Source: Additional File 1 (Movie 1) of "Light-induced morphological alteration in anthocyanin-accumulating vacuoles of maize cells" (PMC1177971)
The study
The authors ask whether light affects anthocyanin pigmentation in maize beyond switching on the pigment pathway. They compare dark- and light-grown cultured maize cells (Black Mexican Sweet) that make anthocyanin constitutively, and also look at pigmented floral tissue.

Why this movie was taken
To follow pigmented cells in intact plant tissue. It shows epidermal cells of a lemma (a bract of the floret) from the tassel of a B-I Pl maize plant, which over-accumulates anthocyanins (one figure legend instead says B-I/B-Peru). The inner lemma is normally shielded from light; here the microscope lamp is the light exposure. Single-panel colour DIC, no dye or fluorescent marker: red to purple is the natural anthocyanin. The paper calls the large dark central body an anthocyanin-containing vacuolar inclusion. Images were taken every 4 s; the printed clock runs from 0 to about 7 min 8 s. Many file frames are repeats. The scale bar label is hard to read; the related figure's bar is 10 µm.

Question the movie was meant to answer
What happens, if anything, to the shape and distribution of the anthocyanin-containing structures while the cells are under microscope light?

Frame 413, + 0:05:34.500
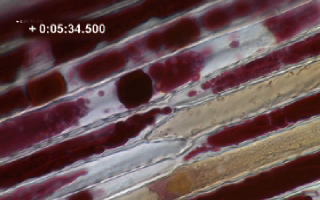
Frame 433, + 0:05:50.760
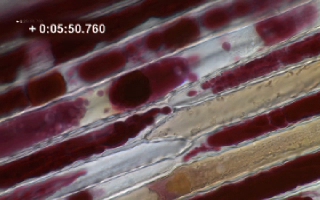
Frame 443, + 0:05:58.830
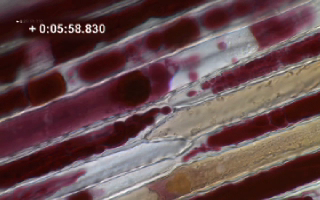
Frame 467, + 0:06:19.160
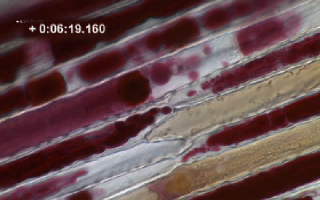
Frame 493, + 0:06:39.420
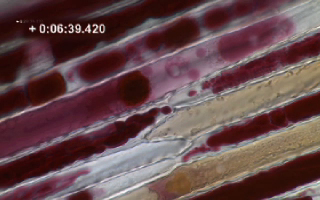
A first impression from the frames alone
A piston-like pigment mass slides for over 90 seconds with nothing visibly pushing it. Frames show the mass filling nearly the whole cell width and advancing toward the inclusion with front and rear moving together. It leaves clear space behind it, travels more than an inclusion width and carries nearby droplets. Established knowledge: streaming usually moves organelles along cytoplasmic strands and often in both directions. Inference: a whole-width plug moving one way suggests volume transfer along the cell, by water entering behind it or volume leaving ahead. Collective cytoskeletal pulling is an alternative. The accompanying paling suggests dilution or thinning.

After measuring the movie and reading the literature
A lengthening pigment body glides along one cell
In one maize bract cell, a cell-wide body of red pigment slides about 40 micrometres toward the cell's dark inclusion, growing longer and paler as it goes; what drives it was not tested, but it is not a rigid piston.

No experiment in this file tests the cause: there is one cell, one focal plane, no membrane, actin or viability marker, no osmotic change and no dark control. What follows separates what is seen from what is inferred.

Seen. In a pigmented maize lemma cell, a red body filling nearly the whole width slides toward the dark inclusion. Its front is still for about 270 s, then travels about 110 px or 40 µm, of which ~93 px falls in the window the first reader gave. Walls and neighbours move about half a pixel or less, and repeated frames were removed. The motion is real.

It starts earlier than stated and is not a piston. The front outruns the rear: length rises 11% over frames 447-477 and 37% over 482-527. A droplet near the front moves with it, but one nearer the inclusion is stationary. In the first interval projected area grows 9-11% while total absorbance changes only 2-3%, so a fixed amount of pigment is diluted or spread. Flattening would look the same, and the width behind the front did not grow.

Inferred. Volume redistribution as the vacuoles fuse is my leading account, at about 50%. Its best support is frame 482: a red sphere beside the inclusion disappears, the clear gap turns pink within one exposure, the front accelerates from 0.71 to 1.24 px/s, and it bulges forward. But only this 1 of 4 fusion or release events gives a clear sustained rise. Frame 412 gives one fast step, 337 is close to noise, and 437 gives none. The fitted onset, 265 s (229-272), falls at or before the first coalescence, so that event is not shown to start the slide. Bulging began before frame 482, and the fit at 497 reverses it. Over frames 447-477 most of the advance is whole-body displacement with no visible driver.

An injured cell with failing membranes overlaps with this account and is nearly as likely: pigment floods compartments abruptly and empty-looking space opens behind the rear. Lace-plant death shows swelling, displacement and rupture. Actin-based pulling is not excluded.

The nearest paper is the source itself. It says fusion bodies "progressed rapidly to fill the entire cell" and prints the successive positions in Fig. 10C-E, without describing or measuring the travel. What is new is a measurement of one body in one cell, after about 40 min of lamp exposure by the figure's labels. Nine searches of openly licensed titles and abstracts found no matching report. I score it as a new case of known vacuole fusion and swelling, with the driver unknown.

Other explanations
(a) Injured or dying cell with failing membranes, perhaps withdrawal from its far end. FOR: pigment floods clear compartments within one exposure (432-437 and 477-482), granules appear, featureless space opens behind the rounded rear; only this cell reacts; lace-plant death includes vacuole swelling, then tonoplast rupture. AGAINST: a distinct front and discrete droplets remain to the end. ~45% as a contributor; it overlaps with volume flow, so these figures do not sum to 100.
(b) Actin-myosin pulling. FOR: speed 0.3-0.5 µm/s is plausible; most displacement in 447-477 is whole-body. AGAINST: stretching, whole-width front, sustained speed rise at one release event. Untested. ~25%.
(c) A thin layer gliding or flattening over a stationary vacuole. FOR: one plane; paler rear; area rises with pigment nearly constant. AGAINST: front spans nearly wall to wall. ~15%.
(d) Drift, focus or repeated frames: rejected for the travel. <2%.
(e) Rigid piston of constant length: rejected.

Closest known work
PMC1177971 (opened; nearest): same cell; reports swelling, fusion, bodies filling the cell and pigment spread. Left as new: only the measured travel, lengthening and unequal front/rear motion of one body.
PMC3466136 (passages opened): lace-plant cell death; swelling vacuole displaces the nucleus, then tonoplast ruptures. Same: swelling displaces contents. Differs: species, developmental death, no travelling pigment body in the passages read.
PMC4302576 (passages opened): induced death; vesicles fuse with the vacuole before tonoplast collapse; membrane retraction in some treatments. Differs likewise.
PMC9967756 (passages opened): review; vacuoles fuse and absorb water; actin involvement. No whole-width sliding in the passages read.
PMC1781452, PMC5387179 (passages opened): anthocyanin inclusions and vesicle fusion; no such motion in the passages read.
PMC9273883 (passages opened): membrane-bound inclusions described as droplet-like and fusing; no sliding in the passages read.
PMC12716901, PMC10659295 (abstracts only): guard-cell vacuole fusion.

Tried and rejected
Drift and frame repeats (rejected). Rigid piston (rejected). Block transport of droplets (rejected). My own first claim that the slide starts because the left cluster fuses: not supported, fitted onset at or before it. My first claim that speed steps track fusion events: only 1 of 4 sustained. Front reversal at frame 482: weakened by bulging at 467 and 477 and by the reversed fit at 497. Window correlation velocities confounded by static walls, not used. Automatic tracks of internal landmarks and the second low droplet jumped, not used. Front edge in a check unreliable from frame 517. Pigment conservation after 482 not testable. Nine searches, openly licensed titles and abstracts only, found no matching report.

